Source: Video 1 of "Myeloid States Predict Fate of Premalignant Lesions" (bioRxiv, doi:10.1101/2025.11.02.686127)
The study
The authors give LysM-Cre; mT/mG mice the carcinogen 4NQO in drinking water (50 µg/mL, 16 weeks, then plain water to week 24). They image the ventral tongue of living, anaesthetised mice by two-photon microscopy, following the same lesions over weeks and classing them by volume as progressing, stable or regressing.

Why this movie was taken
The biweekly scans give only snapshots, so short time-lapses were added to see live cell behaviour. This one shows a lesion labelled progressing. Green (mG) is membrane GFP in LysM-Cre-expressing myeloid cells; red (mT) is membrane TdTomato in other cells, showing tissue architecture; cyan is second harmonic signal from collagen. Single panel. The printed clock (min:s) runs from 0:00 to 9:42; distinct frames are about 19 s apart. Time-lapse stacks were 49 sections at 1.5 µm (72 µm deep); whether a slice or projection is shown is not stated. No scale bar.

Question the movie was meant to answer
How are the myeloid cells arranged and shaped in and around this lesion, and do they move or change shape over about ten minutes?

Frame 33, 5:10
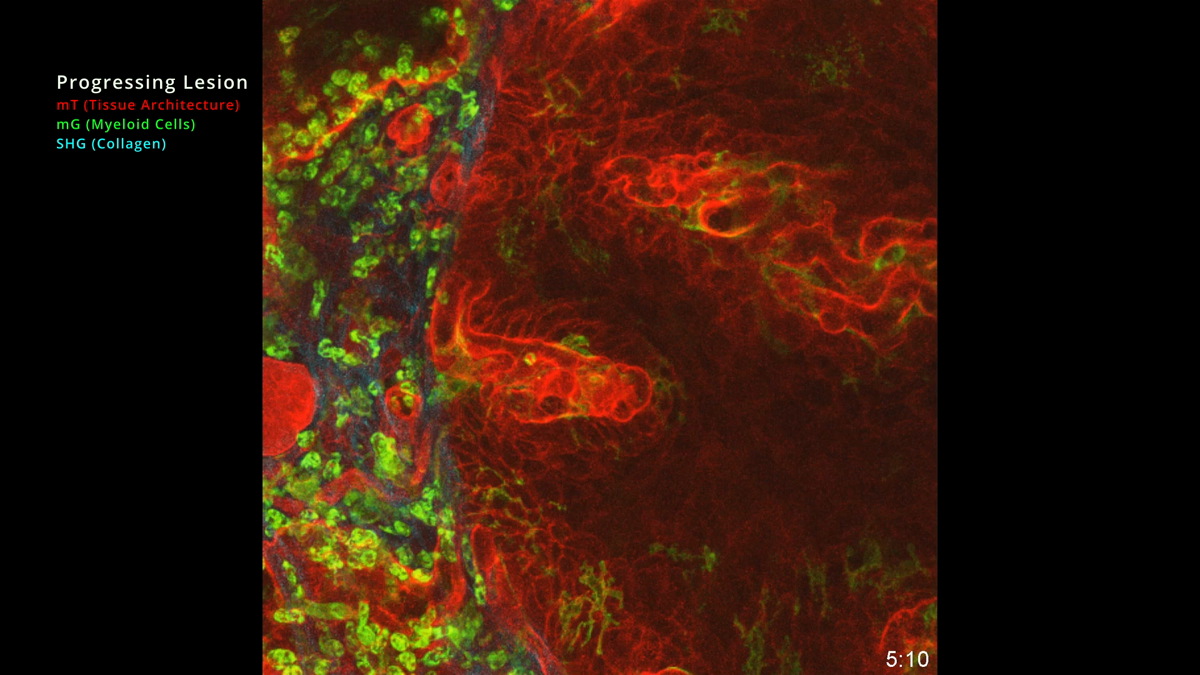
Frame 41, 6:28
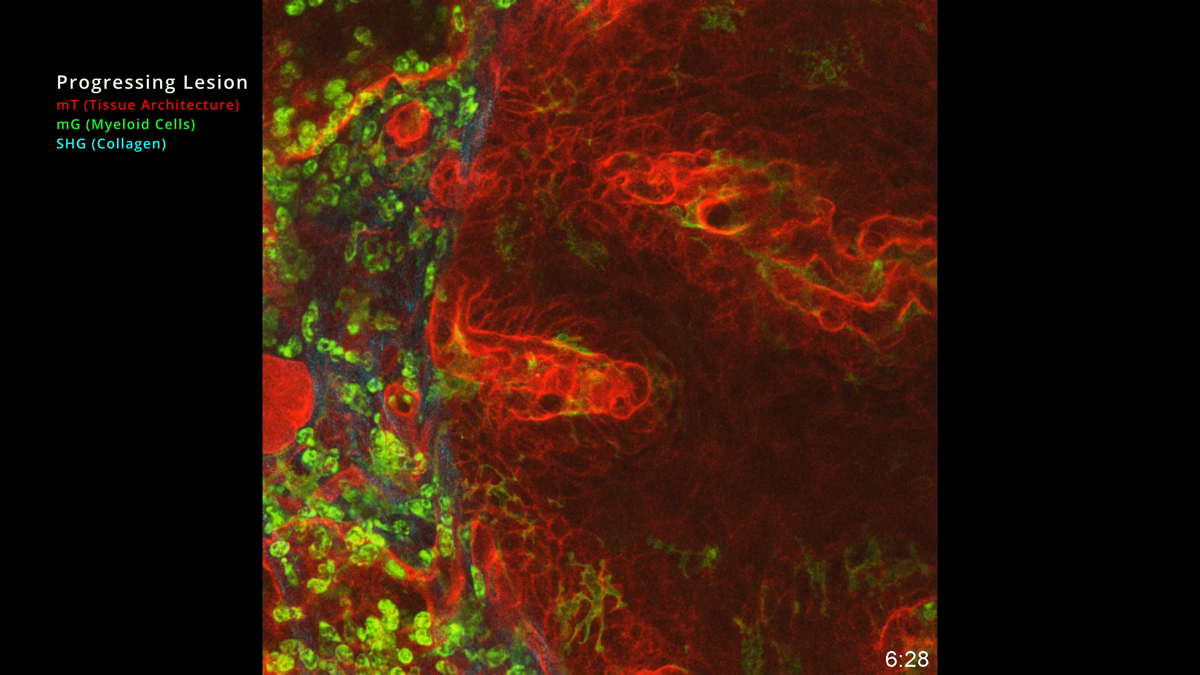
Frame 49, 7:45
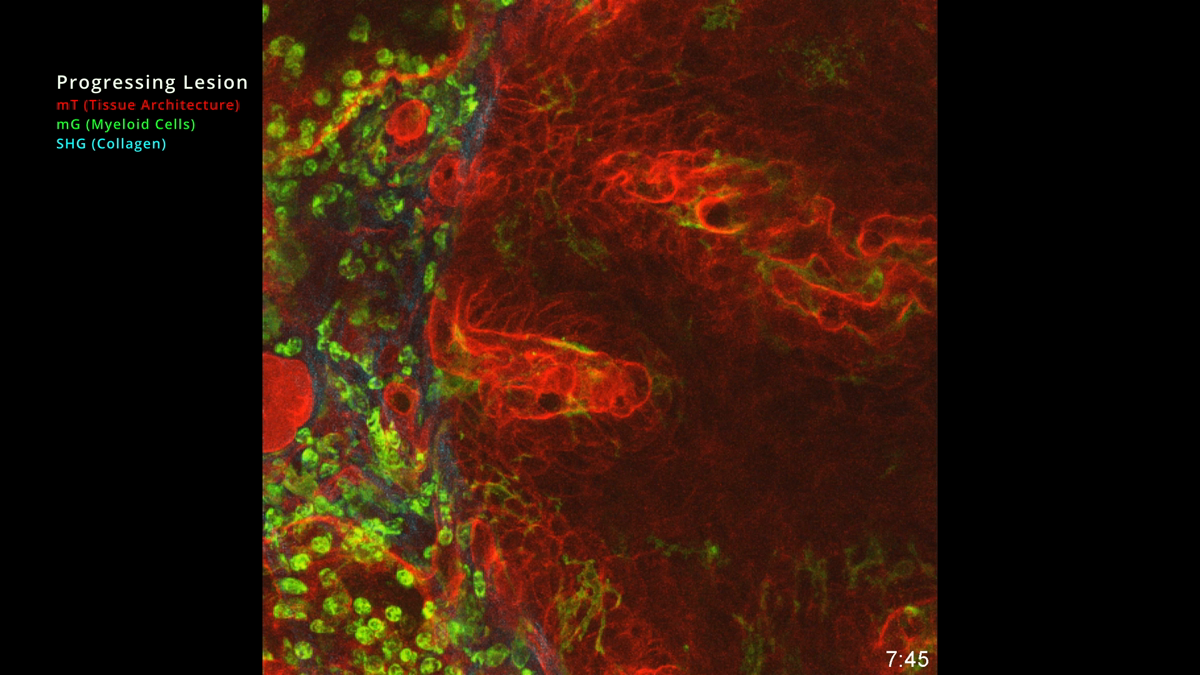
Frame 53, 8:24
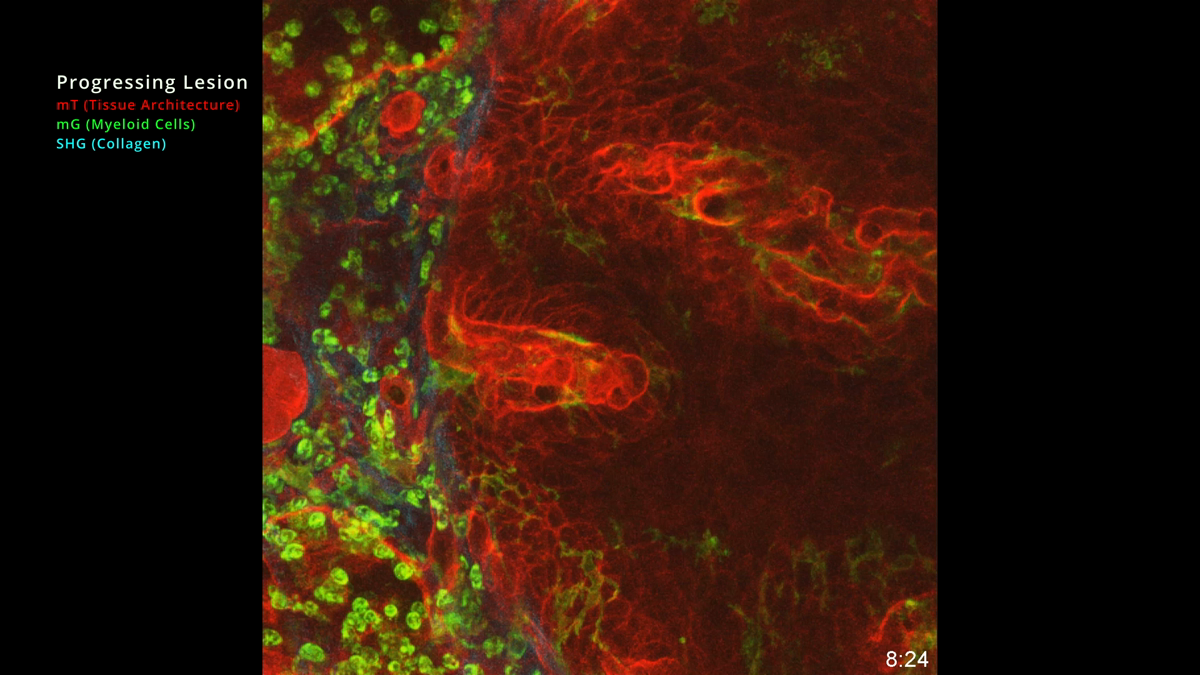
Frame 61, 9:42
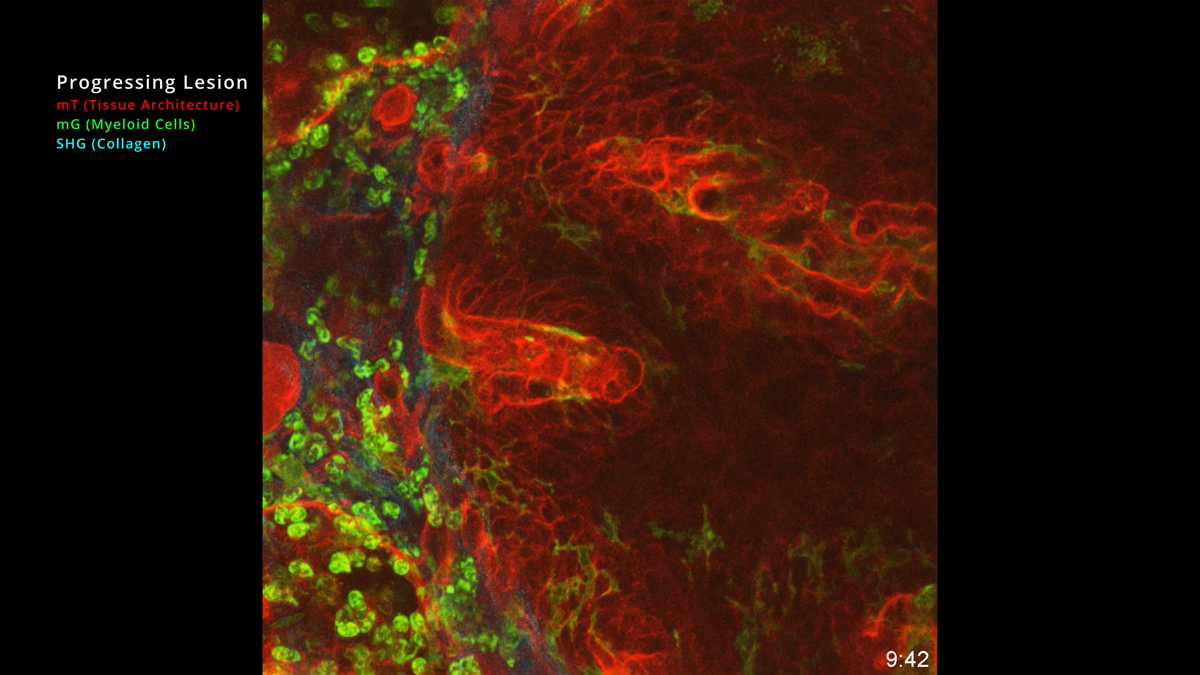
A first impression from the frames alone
A wide lumen crowded with myeloid cells alternates between moving and nearly stationary. Seen: stretched, smeared GFP profiles near 5:10, 6:47 and 7:07 give way to sharp rounded cells that hold position for much of 7:26 to 9:03, after which flattened profiles return. As this happens the TdTomato haze in the interior gives way to a dark, cell-poor area. The cell density looks far above what ordinary blood would give. Possibilities are a dilated venule with slow, stop-and-go flow and high circulating neutrophils, a lymphatic or sinus filled with leukocytes, or a small abscess-like pocket. The haze loss may reflect fewer fast-moving TdTomato blood cells, or a depth shift.

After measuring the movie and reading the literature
White cells line a vessel beside a lesion
A vessel-like channel beside the lesion is crowded with rounded green white blood cells, some resting and some passing throughout the movie; the reported switch to stillness was not found, and the darkening of the channel is best explained by the tissue shifting relative to the microscope.

This concerns one compartment in one movie, without endothelial, lymphatic or neutrophil labels, a flow tracer or a z-stack. Vessel type, cell identity, flow and depth are therefore inferred.

The first reader saw a red-rimmed space crowded with myeloid cells that seemed to alternate between moving and still, losing its red haze meanwhile. The space, crowding, smears and haze loss are real. The alternation was not found. After drift correction, cells holding within 4 px to the next frame were 91 of 184, 42 of 105, 38 of 78, 41 of 74 and 12 of 20 over five periods; the alleged still one is the fourth (p=0.32 against the rest). Over 58 s only 7 of 43 held then, against 24 of 143 early on. Stroma held 0.69-0.81 and chance was 0.09. Resident and replaced cells are mixed throughout; the one striking event is a reshuffle between frames 33 and 35. With five intervals, a small change could be missed.

The haze loss is probably mainly a change in viewing level. The whole tissue moves from frame 39, by 13-19 px at the end. Frame-to-frame changes in lumen red follow stroma over 200 px away (GFP rho 0.72, collagen 0.73). On a whole-field grid the collagen signal, which cannot flow, co-varies in 8 of 14 left-side tiles; none of 29 circular time shifts matched the stromal correlation, and it survives removal of compression-blurred pairs at 0.59. The dark gap widens with a sharp edge and a neighbouring narrow vessel opens similarly. Against this, 6 of 14 left tiles fail in collagen and 10 in red, the epithelium does not co-vary (rho -0.19), another left region fails, the link is weak before frame 39 (rho 0.48), and red dips slightly at frame 37 before the first step. Tilt or a local shift must be assumed, and fewer red blood cells remain possible.

The best reading is an inflamed venule with adherent and passing neutrophil-like cells. The paper says neutrophils lie in vessels in healthy tongue and are abundant in 4NQO stroma; none of the six main figures or the four supplementary figures viewed plots this. Adherent neutrophils in tumour venules are published; only the site is new. Fast single-plane imaging with dextran and CD31/LYVE1 labels would decide.

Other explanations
1. Real stop-and-go flow, stoppage at 7:26-9:03. For: smears; reshuffle f33-35; f47-57 holding slightly high (41/74). Against: p=0.32-0.60, and only 7 of 43 cells held for 58 s. Flow itself is untestable at 19.4 s per stack. 7%.
2. Haze loss because fewer TdTomato blood cells pass. For: the lumen falls far more than other tissue; red starts to dip at f37. Against: co-variation with SHG in 8 of 14 left tiles; sharp fixed edge; thin bright lines in the haze resembling wall seen face-on. 18%.
3. Lymphatic or sinus filled with leukocytes. For: no marker; LYVE1+ vessels exist in this tissue. Against: a narrow vessel with GFP cells in file abuts its right corner, connection unproved. 13%.
4. Abscess-like pocket. Against: thin continuous rim, open cell-free space. 5%.
5. Bleaching or display scaling. Against: red rebounds at f51 and epithelium and mid-stroma barely change. Under 5%.
Rivals 1-2 concern the dynamics, 3-4 the compartment, so they do not sum to one.

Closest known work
Nearest: PMC6071013 (passages read), intravital imaging of mouse CT-26 tumours with robust neutrophil recruitment in collecting and post-capillary venules, non-rolling cells fully adherent. Same: adherent and moving neutrophils in tumour-associated venules. Differs: grafted tumour, labelled endothelium, platelets and Ly6G. Left as new here: only the site (tongue stroma beside a 4NQO lesion), in one unlabelled vessel. PMC7753044 (passages read): LysM-GFP mice, intravascular neutrophil adhesion in brain after LPS; different organ and trigger. PMC10674452 (passages read): neutrophils attaching to and crossing tumour vessel walls. PMC4757793 (passages read): human melanoma vessels; abstract says about half do not support flow; relevant only to rival 1. Six searches found no intravital report of tongue venules under 4NQO, but cover only titles and abstracts of open papers.

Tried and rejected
Alternating phases: not found by image correlation, one-interval or 58 s holding. Smear scoring by local smoothness: unreliable, mostly flagged compression blur. Sideways drift size as direct cause: frame-to-frame rho 0.11, p=0.57. Upper-left tissue as a second depth readout: failed, rho 0.20. Hand-picked region replaced by a whole-field grid; its two right-hand columns were blank and the next lies on the black border, so printed right-side denominators of 80 overstate the imaged tiles (about 50) and are not quoted. Some registration regions on the right overlap black margin or lost lock at f57-61; cumulative drift is taken from the others. Cell density against blood: not calculated, since scale and slab depth are unknown.

